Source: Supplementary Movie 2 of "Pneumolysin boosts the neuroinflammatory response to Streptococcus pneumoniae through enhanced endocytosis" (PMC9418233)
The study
The authors expose cultured primary mouse glia (astrocytes and microglia) to lysates of Streptococcus pneumoniae or to recombinant pneumolysin (PLY), a cholesterol-binding, pore-forming toxin, and study endocytosis and inflammatory signalling.

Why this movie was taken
It follows the surface of living primary mouse microglia at high resolution before and after addition of 2 HU/ml PLY, a dose the authors call sublytic. Left panel: transmitted light. Middle: FM4-64, a dye that binds the outer leaflet of the plasma membrane and, according to the authors, becomes much brighter in internalised, acidified vesicles; shown in the Fire pseudocolour scale (ImageJ), where colour codes intensity. Right: not described, but appears to be an overlay of the two. The printed clock runs from -150 s to 450 s, with 0 s the time of treatment; later frames are labelled PLY. 37 frames; the frame interval is not stated and no scale bar is visible in the frames shown.

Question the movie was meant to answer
How do the membrane, cell shape and FM4-64 signal of microglia behave before and after PLY is added?

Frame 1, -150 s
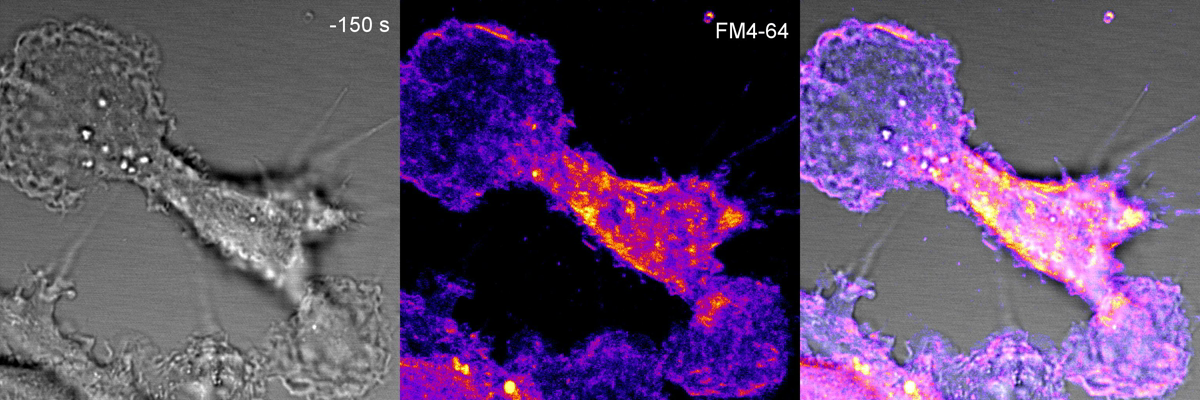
Microglia are the brain's resident macrophages, and even at rest they keep their surface moving: actin polymerisation pushes out ruffles and filopodia, while endocytosis and recycling continually take in plasma membrane and return it. That cholesterol-rich membrane is what pneumolysin will target. From other work, its monomers bind cholesterol, assemble into rings and perforate the bilayer, letting in ions, including calcium. A sublytic dose asks how a cell that survives this copes, for instance by remodelling its cortex, shedding membrane or altering uptake.

Before toxin, the central microglia looks polarised and intact. A thick, tapering cell body links broad, flat lamellae with scalloped, ruffled margins, although the smaller lamella could belong to an adjoining cell. Fine straight processes extend from the body's free end, probably filopodia or retraction fibres, and refractile granules, likely vesicles or lipid droplets, cluster where the body meets the larger lamella. FM4-64 labels the lamellae weakly and the body more strongly, with bright patches along its flanks and at its tip. Folded membrane could produce these, as could dye already endocytosed into acidified vesicles; one frame cannot separate them. The neighbouring cell also contains a few compact bright spots, better candidates for endosomes. Baseline uptake has therefore probably begun, so any toxin effect must be judged against it.

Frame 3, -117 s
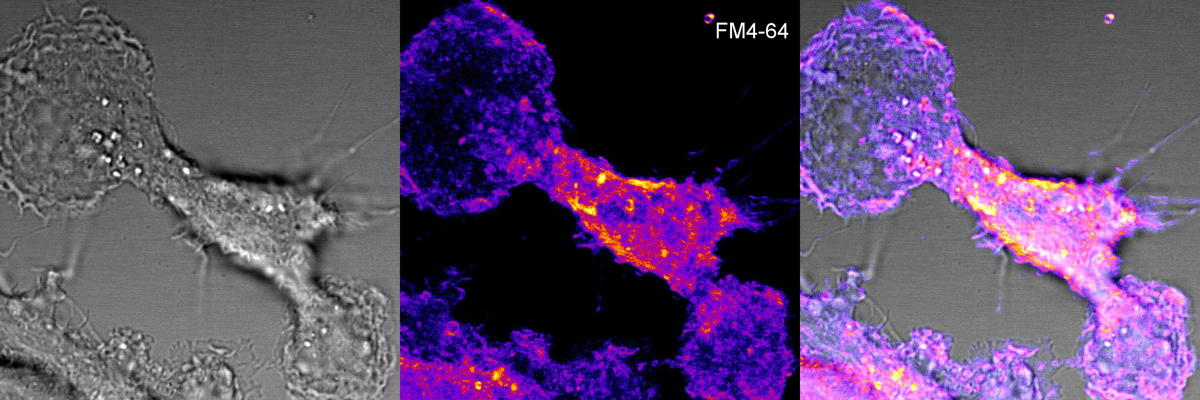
The microglia are remodelling their edges within seconds, with no toxin present. The large lamella both advances and retracts: its far margin pushes outward, while a lobe near the body pulls back by -133 s, leaving faint thin strands like retraction fibres. By -117 s that margin has filled out again into a smoother, rounder outline with short folds along its rim. Local switching between Rac/Arp2/3-driven actin protrusion and actomyosin contraction probably underlies this. The smaller lamella also draws away from the cell beside it, opening a gap, and that cell's border now carries fine, fringe-like filaments.

Internal traffic continues too. Refractile granules rearrange at the neck, with some now within the body, and the compact FM4-64 spots in the neighbouring cell shift, as endosomes would. A small FM4-64-rimmed ring there, clear at -133 s and still present, could be a macropinosome or a curled ruffle. The bright patch where the body meets the smaller lamella largely disperses, favouring transient folding over a stable endosome store. Ruffling and retraction alone therefore cannot later be credited to PLY.

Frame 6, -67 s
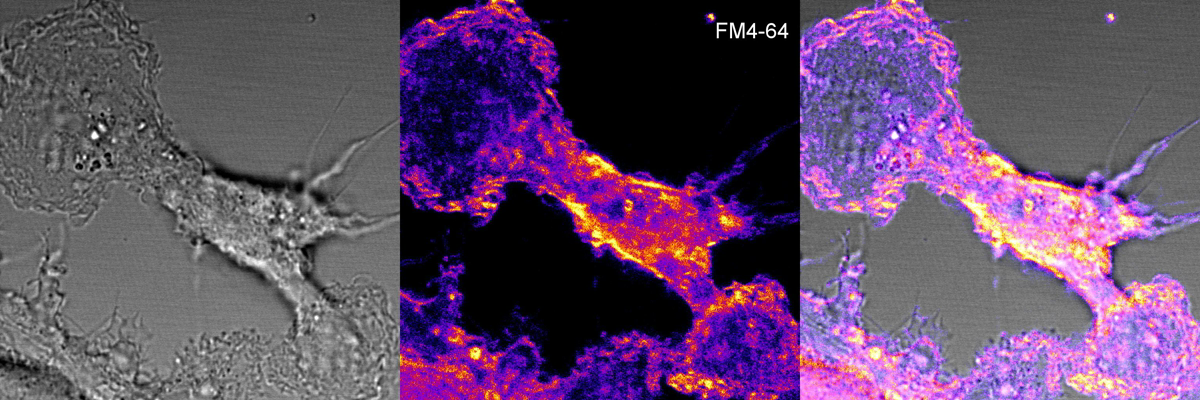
The microglia are running fast cycles of lamellipodial extension and ruffling, still without toxin, and the balance favours spreading: the large lamella's folded outer margin moves outward by roughly a tenth of its radius. By -100 s, thin, weakly labelled sheets spread from the neck of that lamella and into the gap beside the smaller one. At -83 s the sheet in the gap has a brighter, folded edge, and by -67 s textured membrane fills much of that space. Branched actin probably drives each sheet outward before its poorly anchored edge folds back; stacked membrane would then raise FM4-64 signal without more dye being taken up. Small loops along the body's flank also appear and are largely gone by -67 s, as curling ruffles would be.

A labelled ring inside the body persists throughout, making it a better candidate for a vesicle, perhaps a macropinosome, though its closure from the surface was not seen. Margins of all the cells brighten by -67 s, but the granules and a stationary particle beside the cells darken in transmitted light, so the focal plane has moved; this is not clear evidence of increased endocytosis.

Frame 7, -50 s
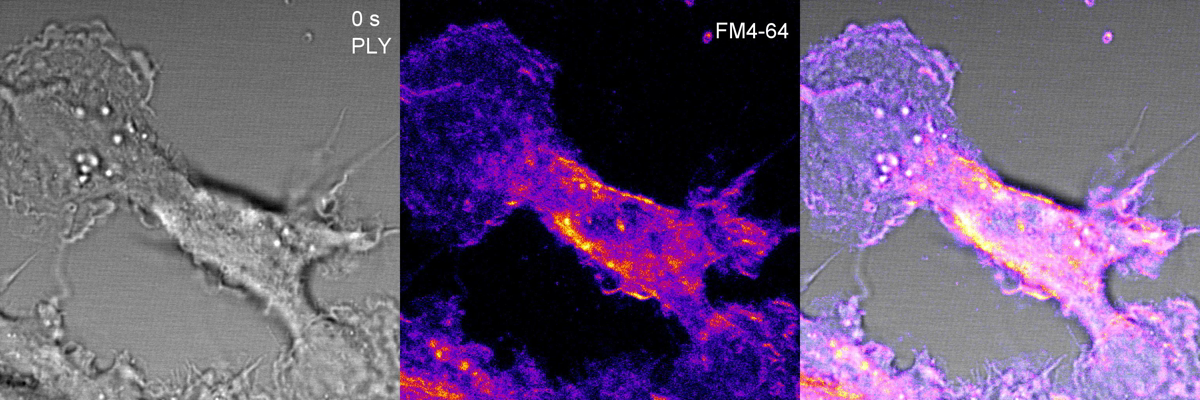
Pneumolysin has just been added, and the microglia remain attached and spread, without obvious swelling, blebbing or collapse. The printed clock reads 0 s, so this is the start of exposure rather than -50 s. More has changed across this step than between any earlier pair of frames, suggesting an unseen pause for the addition. The large lamella's folded margin still lies about where its spreading had carried it. The body's free end has spread a fan of folded membrane where a compact tip with fine processes stood, and its lower flank carries a thin, curled loop. These resemble the actin-driven ruffles seen before toxin, so they need not reflect pore formation or calcium entry.

FM4-64 signal over the cells falls by about a quarter, while granules and a stationary particle beside the cells turn bright in transmitted light. Refocusing during addition, or dye dilution, explains this better than membrane loss. Part of the neighbour's sheet beside the smaller lamella has left the view because the field shifted; what remains ends in a fringe of fine spikes. The body's ring now looks like an elongated spot, perhaps a vesicle cut at another level. The neighbour's distinct spots still fit endosomes.

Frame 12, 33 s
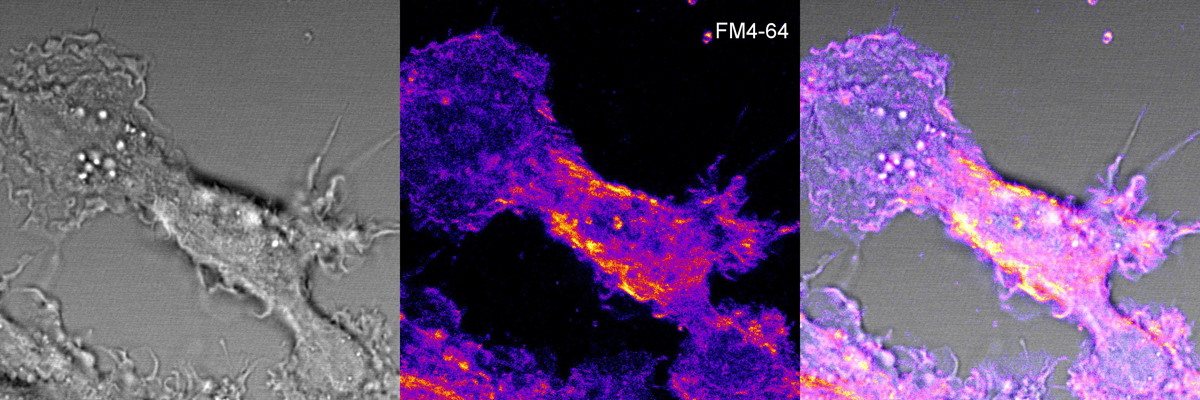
The microglia have switched from spreading to withdrawing: over the next five frames, about 75 s into pneumolysin exposure by the clock's 15 s per frame, the large lamella's folded margin moves steadily inward, by nearly a tenth of its radius. The rim crumples into short ruffles as it goes, the body's lower flank grows curled projections, and the neighbouring cell carries more fringe-like filaments. The untreated cells ruffled as actively, but there the margin was advancing, so the reversal is the better candidate for a toxin effect. Contraction of the cortex, or weaker protrusion, would produce it. In astrocytes, sublytic pneumolysin causes retraction that needs its pore-forming capacity but still occurs when calcium is depleted (PMC3210454), so calcium entry need not be the trigger here.

FM4-64 rises along the body's lower flank and compact spots sharpen inside the body and large lamella, clearest in the last two frames. A stationary labelled particle beside the cells brightens at the same step, so refocusing explains much of this, although stacked membrane or newly filled endosomes could contribute. The dye does not flood the cell interior, and no large blebs appear, which fits a sublytic dose.

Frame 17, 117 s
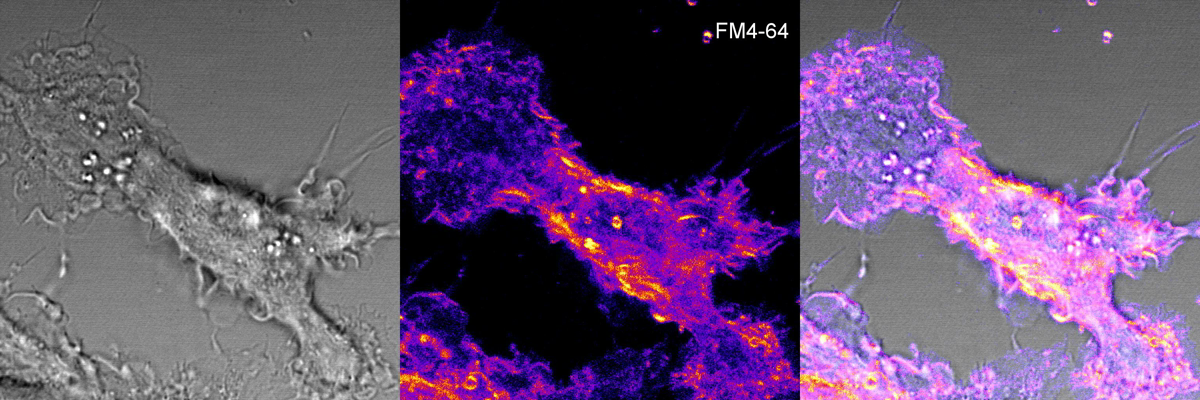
The microglia keep withdrawing their lamellae through a further 75 s, to about 150 s of pneumolysin, with the plasma membrane intact. The large lamella's folded rim has now receded by about 15% of its radius since addition, and its FM4-64-labelled area has begun to fall. Beyond the folds a thin, weakly labelled veil becomes visible. Its edge stays at or just inside the line the margin held at addition, so it is probably flat, adherent membrane left behind by the retreating folds rather than a new protrusion. This fits contraction of the thicker, ruffled part of the lamella while its thin base stays stuck to the dish.

Several labelled rings become more distinct, suggesting vesicles at or just beneath the surface. The body's persistent spot resolves back into a ring, supporting the earlier vesicle reading; other rings appear in the smaller lamella and neighbouring cell, and small spots gather near the large lamella's rim. Macropinosomes from closing ruffles could explain them, perhaps as membrane repair, but closure is not seen, and a stationary labelled particle also sharpens, so focus contributes. FM4-64 concentrates into sharper streaks along the body's flanks without filling the cytoplasm, so gross permeabilisation to dye remains unlikely.

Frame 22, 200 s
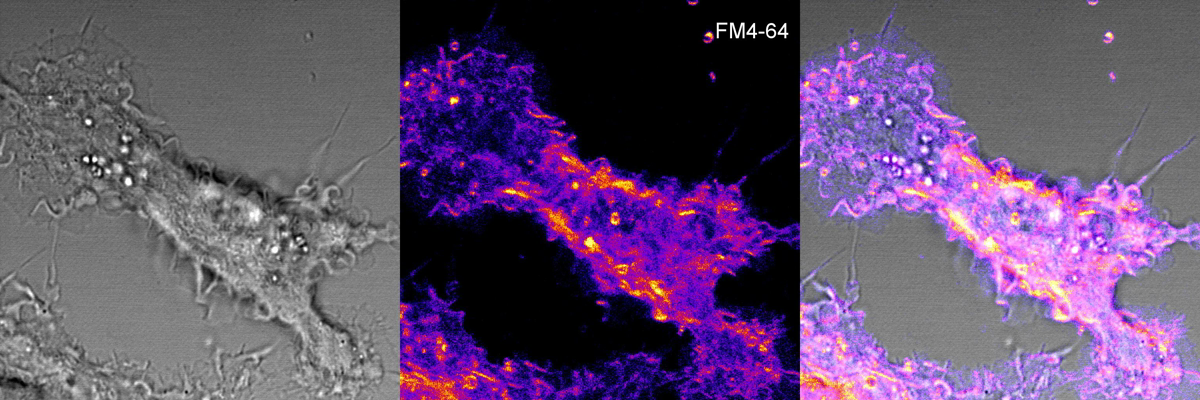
The microglia are trading broad, smooth edges for short, curled projections as they go on shrinking, now about 225 s into pneumolysin, still attached and without visible lysis. The large lamella's folds have drawn in by about a fifth of their radius since addition, leaving the stationary veil around them. Fingers and loops become more numerous along both flanks of the body, and the neighbour's thin sheet breaks up into a fringe of bent processes from about 180 s. Local protrusion combined with contraction of the cortex could produce this. In neuroblastoma cells pneumolysin activates RhoA and Rac1 (reported in PMC3210454), so a toxin contribution is plausible, though there is no untreated control here.

At the large lamella's rim, a small hollow bead with an FM4-64 shell forms near the tip of a thin process by about 180 s. It stays in place as the rim recedes from it, so it could be a bleb or vesicle in the making; release is not seen. Elsewhere FM4-64 is redistributed rather than raised: long streaks on the lower flank break into patches, and the smaller lamella's bright cluster spreads along its margin. The body's ring barely moves or brightens, giving no sign of rapid new uptake or progressive acidification.

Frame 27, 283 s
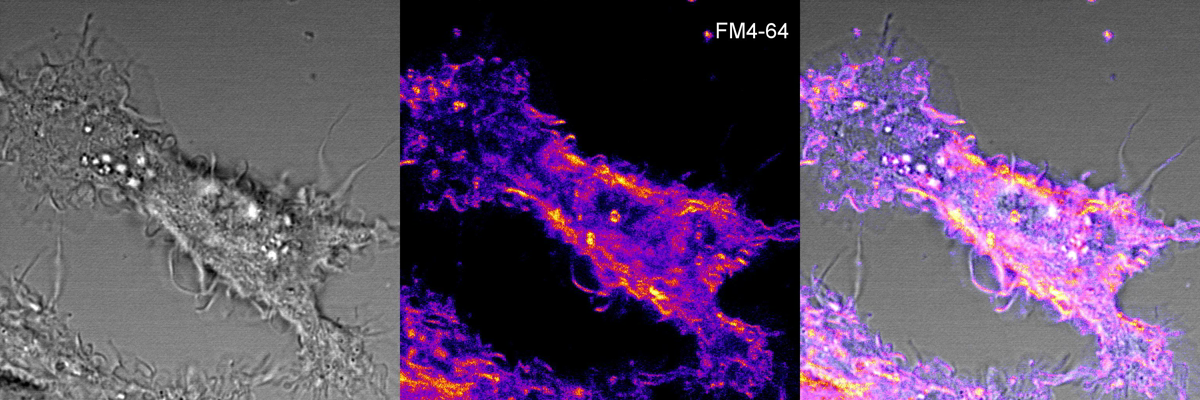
The microglia keep converting sheet-like edges into thin, curled projections over the next 75 s, to about 300 s of pneumolysin, still attached and with no visible lysis. Retreat of the large lamella's folds slows, while FM4-64 coverage falls by about a fifth in both lamellae and the neighbour's sheet thins. Granules and a stationary particle darken, so a moving focal plane adds to this dimming. The free-end fan loses its rounded lobes and narrows. On the body's lower flank, a new curved process grows to meet the tip of an older straight one, closing a conspicuous loop. Weakening support for sheets, with bundled actin and contraction persisting, could produce this; Rho-family signalling downstream of pneumolysin is a plausible driver but remains a guess.

The hollow bead at the large lamella's rim now lies clear of the receding folds, with a dark gap between them, although a thread too fine to see may still hold it. Mixed glia, microglia included, shed membrane vesicles within 5 min of this same toxin dose (PMC6203718), so shedding is a fair reading. The body's ring keeps nearly the same size, neither fusing nor filling visibly. Bright clusters nearby split into two or three lobes, perhaps grouped endosomes jostling. No wave of new internalised signal follows.

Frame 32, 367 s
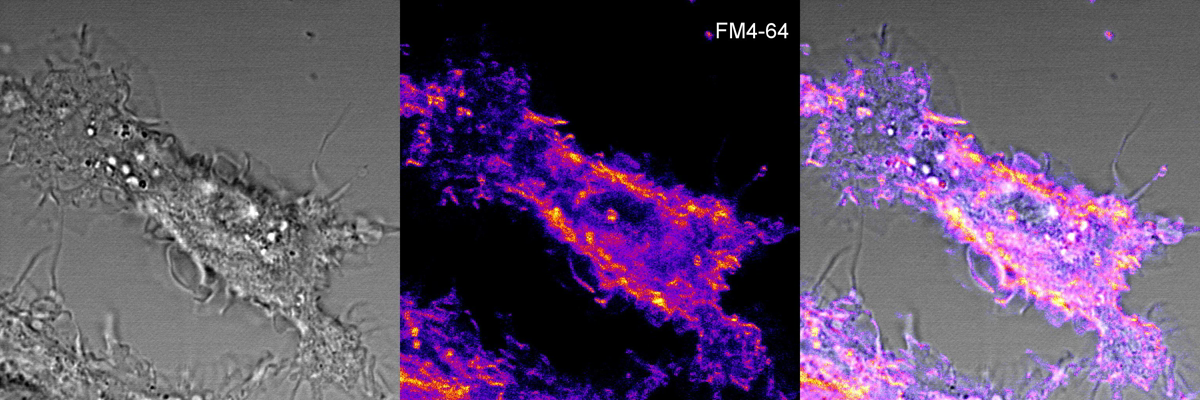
The microglia now largely hold their overall shape, about 375 s into pneumolysin: the large lamella's folds have almost stopped retreating, while the finest processes retract and round up. At the body's free end, a narrow pair of labelled strands becomes a small, rounded lobe with an FM4-64 rim and dark interior by about 330 s, which then persists. It could be a curled ruffle or a local bleb where cortex has loosened from membrane. Nearby, FM4-64 looks beaded along a straight process at about 360 s, then gathers into a bulb by 375 s as the fine thread beyond it vanishes. Loss of supporting actin, letting membrane bunch up, would explain this. Pore-forming toxins can trigger membrane shedding in other cells, but a faint labelled stalk still joins this bulb to the body.

At the large lamella's far side, a thick, strongly labelled mass begins to bulge in from the edge of the field, perhaps another cell's process or an unseen part of this lamella drawing in. A small labelled ring or doublet near the free end persists from about 330 s, perhaps a new vesicle, although the original ring stays put. The surrounding oval excludes FM4-64, probably because the focal plane now cuts the nucleus, so the cell interior remains unflooded and the membrane grossly sealed.

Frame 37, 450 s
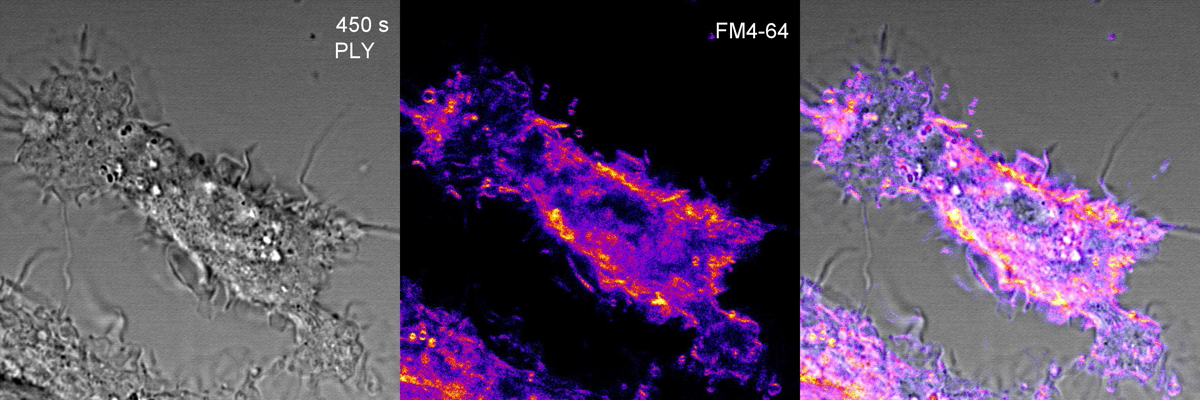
The microglia end the recording attached and unlysed, 450 s into pneumolysin, with the main cell's lamellae compact and no longer retreating much. The thick labelled mass draws further in over the large lamella, trailing straight spikes behind it like retraction fibres; it probably is a contracting process of another cell or of the lamella's unseen side. Beside it a labelled patch resolves by about 420 s into a hollow ring, clear at the end: possibly a macropinosome, or a curled ruffle, since closure is not seen. The body's long-lived ring fades after about 390 s while granules and a stationary particle beside the cells darken steadily, so the focal plane moving off it is the simplest explanation.

At the free end, the rounded lobe disappears as the tip tapers, so retraction or deflation seems likely. The bulb dims in FM4-64, but transmitted light keeps showing a small sphere in the same place while the shaft that carried it shortens or leaves focus. The bulb is therefore not reabsorbed; it may be shed or held by an unseen thread. Several small labelled rings appear beside the neck only in the last frame. Shed vesicles, which glia release at this toxin dose (PMC6203718), would fit, but so would drifting particles. FM4-64 still spares the probable nucleus, with no general rise in vesicle signal.

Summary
Microglia continually remodel their surface: branched actin pushes out sheets, contraction pulls them back, and endocytosis exchanges membrane. Before toxin the lamellae ruffled, folded and retracted locally, but the large one was advancing overall. Pneumolysin is known to perforate cholesterol-rich membranes and admit calcium. Here its addition produced no swelling or lysis at once, but the large lamella changed direction. By the printed clock (0 s at addition, 15 s per frame afterwards), its folded margin withdrew steadily from the first frames, lost about a quarter of its radius by roughly 300 to 330 s, then nearly stopped.

A thin veil stayed at or just inside the starting margin, probably adherent membrane left behind. Meanwhile the smaller lamella shrank, the neighbour's sheet broke into a fringe, and hooked projections and loops lined the body, which looked broader. A net shift from protrusion toward cortical contraction probably explains this. The cells stayed attached, dye never flooded the interior, and the probable nucleus, once in focus late on, excluded FM4-64, so gross membrane failure is unlikely.

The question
The movie answers partly. Shape answers most clearly: lamellae that were spreading before toxin retract after it, into smaller, fringed forms, without visible lysis. The retraction shows in transmitted light and persists when early and late frames at similar focus are compared. FM4-64 redistributes into streaks and folds. Mean signal over the cells falls by about a quarter at addition, recovers about 15% by 150 s and then stays level. The focal plane jumps at addition and drifts afterwards, so these changes do not measure uptake. Labelled rings and spots persist or appear, but some predate toxin and closure from the surface is never seen; whether endocytosis changes is unresolved. In the paper's bacterial-lysate movie, FM4-64 scarcely rises for about 8 min and then climbs over tens of minutes, so 450 s may be too short. One main cell and no vehicle control prevent firm attribution to PLY.

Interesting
First, retraction follows addition within tens of seconds. I am confident of the reversal, but not its cause: spreading lamellae can retract spontaneously, and adding fluid may disturb them. Microglia given lysates that contain pneumolysin but lack capsule shrink and leave thin processes, while mock-treated ones show small ruffles (PMC6525981), which supports a toxin effect. In astrocytes such shape changes need pore-forming capacity but persist with calcium depleted (PMC3210454). Image LifeAct and calcium with vehicle or non-pore-forming PLY, then inhibit ROCK or Arp2/3.

Second, two labelled spheres form on thin processes: a bead at the large lamella's rim that lies clear of it by about 300 s, and a bulb that remains as a separate-looking sphere to 450 s. They could be shed to remove pores; glia shed vesicles at 2 HU/ml in a calcium-dependent way (PMC6203718). Confidence is moderate that they separate from the visible edge, low that they are released, since fine threads may persist. Use faster volumetric imaging with labelled PLY and ESCRT-III, and repeat without calcium.

Third, one ring in the body, visible before toxin and until about 390 s, scarcely changes size. It could be a vesicle with stalled maturation or a stable surface fold. Its late loss follows the focal drift, so it need not have fused or moved. Use fluid-phase dextran, a pH sensor and Rab5/Rab7 markers in z-stacks, with and without toxin.

